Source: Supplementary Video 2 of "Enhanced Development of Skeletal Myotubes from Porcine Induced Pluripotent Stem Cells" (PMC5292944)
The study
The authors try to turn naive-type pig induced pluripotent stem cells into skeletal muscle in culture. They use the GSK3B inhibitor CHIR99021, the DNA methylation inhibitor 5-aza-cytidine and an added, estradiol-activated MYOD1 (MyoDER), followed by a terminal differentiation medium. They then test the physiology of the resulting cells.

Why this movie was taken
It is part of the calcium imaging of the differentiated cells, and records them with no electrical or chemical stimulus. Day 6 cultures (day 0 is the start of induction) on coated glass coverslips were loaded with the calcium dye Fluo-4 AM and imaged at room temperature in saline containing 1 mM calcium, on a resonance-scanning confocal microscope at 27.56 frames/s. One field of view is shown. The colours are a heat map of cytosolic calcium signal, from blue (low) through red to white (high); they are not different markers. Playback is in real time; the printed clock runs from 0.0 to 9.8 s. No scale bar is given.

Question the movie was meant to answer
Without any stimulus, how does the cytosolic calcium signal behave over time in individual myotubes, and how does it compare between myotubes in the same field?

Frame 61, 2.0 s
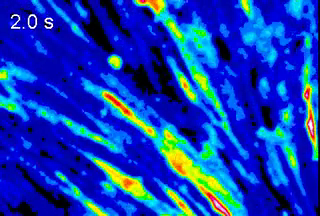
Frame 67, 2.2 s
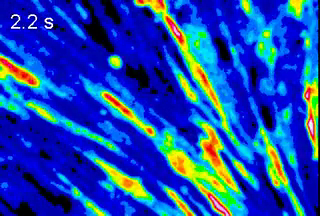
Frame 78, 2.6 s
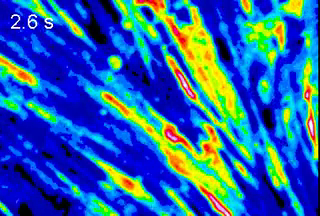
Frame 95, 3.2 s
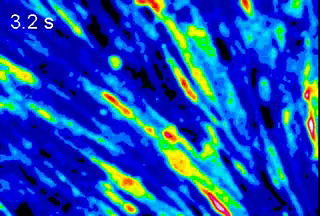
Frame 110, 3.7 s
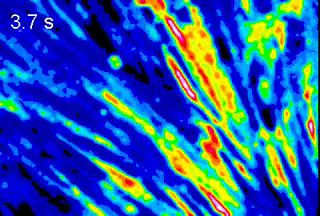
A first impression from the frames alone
A late broad cell comes back into step with its neighbour by the next round. Seen: the long slender myotube leads by about 0.2 s near 2.1 s and is high alone in frame 67. It leads by about the same near 7.2 s and is nearly alone in frame 215. In the round after each of these the lag shrinks: about 0.05 s near 3.5 s, and the broad cell slightly first near 8.4 s. The broad cell's interval is therefore long (about 1.6 s) and then short (about 0.9-1.2 s), while the slender myotube stays nearer 1.1-1.4 s. Inference: two unrelated rhythms should let a timing error persist or grow. An error that is corrected within one cycle suggests real coupling (electrical, mechanical or shared drive) with variable delay and no fixed leader. Eight rounds and only two large errors make this suggestive, not proven.

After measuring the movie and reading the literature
Neighbouring young muscle cells slip, then realign
In one dish of pig stem-cell-derived muscle, a thin muscle cell and a broad one lying against it flashed with calcium within about 0.07 s of each other in six of eight rounds; in the other two the thin one fired 0.20-0.25 s early, yet both were back in step by the next round, which is unlikely for two independent clocks but does not show that the cells correct their timing.

The decisive tests, blocking gap junctions, labelling membranes or recording from both cells, cannot be run on a movie, and the one test of 'error correction' that could be run did not support it.

What is seen is solid but small: one pair, one field, eight rounds. Young pig myotubes flash with calcium about every 1.25 s. After removing 19 repeated frames, a slender myotube and the broad cell against it fire within 0.07 s of each other in six of eight rounds. In the other two the slender cell leads by 0.20 and 0.25 s and stands alone, bright for 5-7 frames while its neighbour is flat. In both cases the pair is back in step one round later.

Two unrelated clocks are unlikely. Shuffled intervals rarely give lags this tight (p=0.0065). A window-free count gives p=0.0004 or less, and the same test leaves the knob, left-edge and right cells at chance. Two cautions: the pair was picked by eye, and with a looser 0.25 s tolerance the pair is borderline (p about 0.05-0.06) while the distant left-edge cell also scores (p=0.009). Some loose field-wide coordination may therefore exist, and the link is not shown to lie at this particular contact.

The claim that an error is corrected goes too far. Lag and next broad-cell interval correlate at -0.60, p=0.075; a shared trigger with a fresh random delay each round gives the same. The broad cell's interval shortened after one slip only (0.87 s); after the other it was average and the slender cell waited longer (1.42 s). The broad cell was well rested at both slips, so refractoriness is a poor explanation.

The broad cell also has closer partners: three of four other sites tested match it within 0.07 s in all eight rounds and the fourth in six, though two of the sites may be one cell. My best reading is a tightly timed local group with one loosely attached member, joined by a link or by a shared trigger; cause and direction are untested.

The paper calls the activity asynchronous. Figure 5a plots four cells with differing cycle counts, none identifiable as this pair, and the supplement adds nothing on timing between cells. The slip and return was not found in the other four movies; one acetylcholine pair slips without a clean return. Electrical spread between partly fused rat myotubes, which can fall short of threshold, is already described (PMC5095645). What is left as new is a modest calcium-imaging instance with two slips.

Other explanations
1. Independent oscillators with similar periods, about 5%. For: equal mean interval (1.259 v 1.257 s); borderline test at 0.25 s. Against: p=0.0065, 0.003, 0.0004 or less.
2. Shared trigger (another cell or one outside the field) with a random delay each round, no link, about 30%. For: at least three other sites keep the broad cell's timing in 8 of 8 rounds; reproduces the lag statistics; loose coordination with the left-edge cell. Against: nothing decisive.
3. Active phase correction between coupled cells, about 12% (a subset of 'link'). For: 2 of 2 slips gone next round; r=-0.60. Against: p=0.075, not needed, and only 1 of 2 slips followed by a short broad interval.
4. One partly joined cell, about 10%. For: adjacent, 6 of 8 together. Against: 2 of 8 rounds with the strip high alone for 5-7 frames. No membrane label.
5. Mechanical link, about 10% (a subset of 'link'). For: these cultures contract. Against: steps of 1-2 frames in several separated sites argue against pure displacement; stretch-triggering not tested.
6. Artefact, under 3%. Repeats removed; clean slender segment used. The second step in the slender middle and lower ROIs when the broad cell fires is probably overlap, as the upper segment lacks it.

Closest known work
Nearest: PMC5095645 (opened, passages), rat primary myotubes on electrode arrays. Same: near-synchronous spontaneous firing, possible slower spread across myotubes, and subthreshold potentials read as electrotonic spread between partly fused, electrically coupled myotubes that can fail to reach threshold. Left as new: a calcium-imaging example in pig iPSC myotubes of two slips (2 of 8 rounds) with return in the next round, not found in the passages read.
PMC4574010 (opened): pig primary myotubes contract spontaneously and regularly; no cell-to-cell timing in the passages.
PMC4672046 (opened): human stem-cell myotubes with spontaneous action potentials by abstract; no match for synchrony or coupling.
PMC4924097 (opened): aligned C2C12 myotubes; nothing relevant in the matches.
PMC6062622 (abstract only): synchronised Ca2+ release in heart tissue.
PMC9541716 (abstract only): mechanical feedback in heart cell cultures, a lead for the mechanical rival.

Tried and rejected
Regression of next interval on lag as proof of correction: p=0.075 and matched by a memoryless shared drive. Onsets from the slender middle and lower ROIs: overlapped by the broad cell. Refractoriness as cause of slips: not supported. Tight whole-field drive: knob, left-edge and right cells are at chance within 0.07 s of the broad cell, though loose coordination at 0.25 s remains for the left-edge cell. Identifying the pair with the 8-cycle trace of Fig. 5a: onsets differ. A clean second example in S5: partial only.

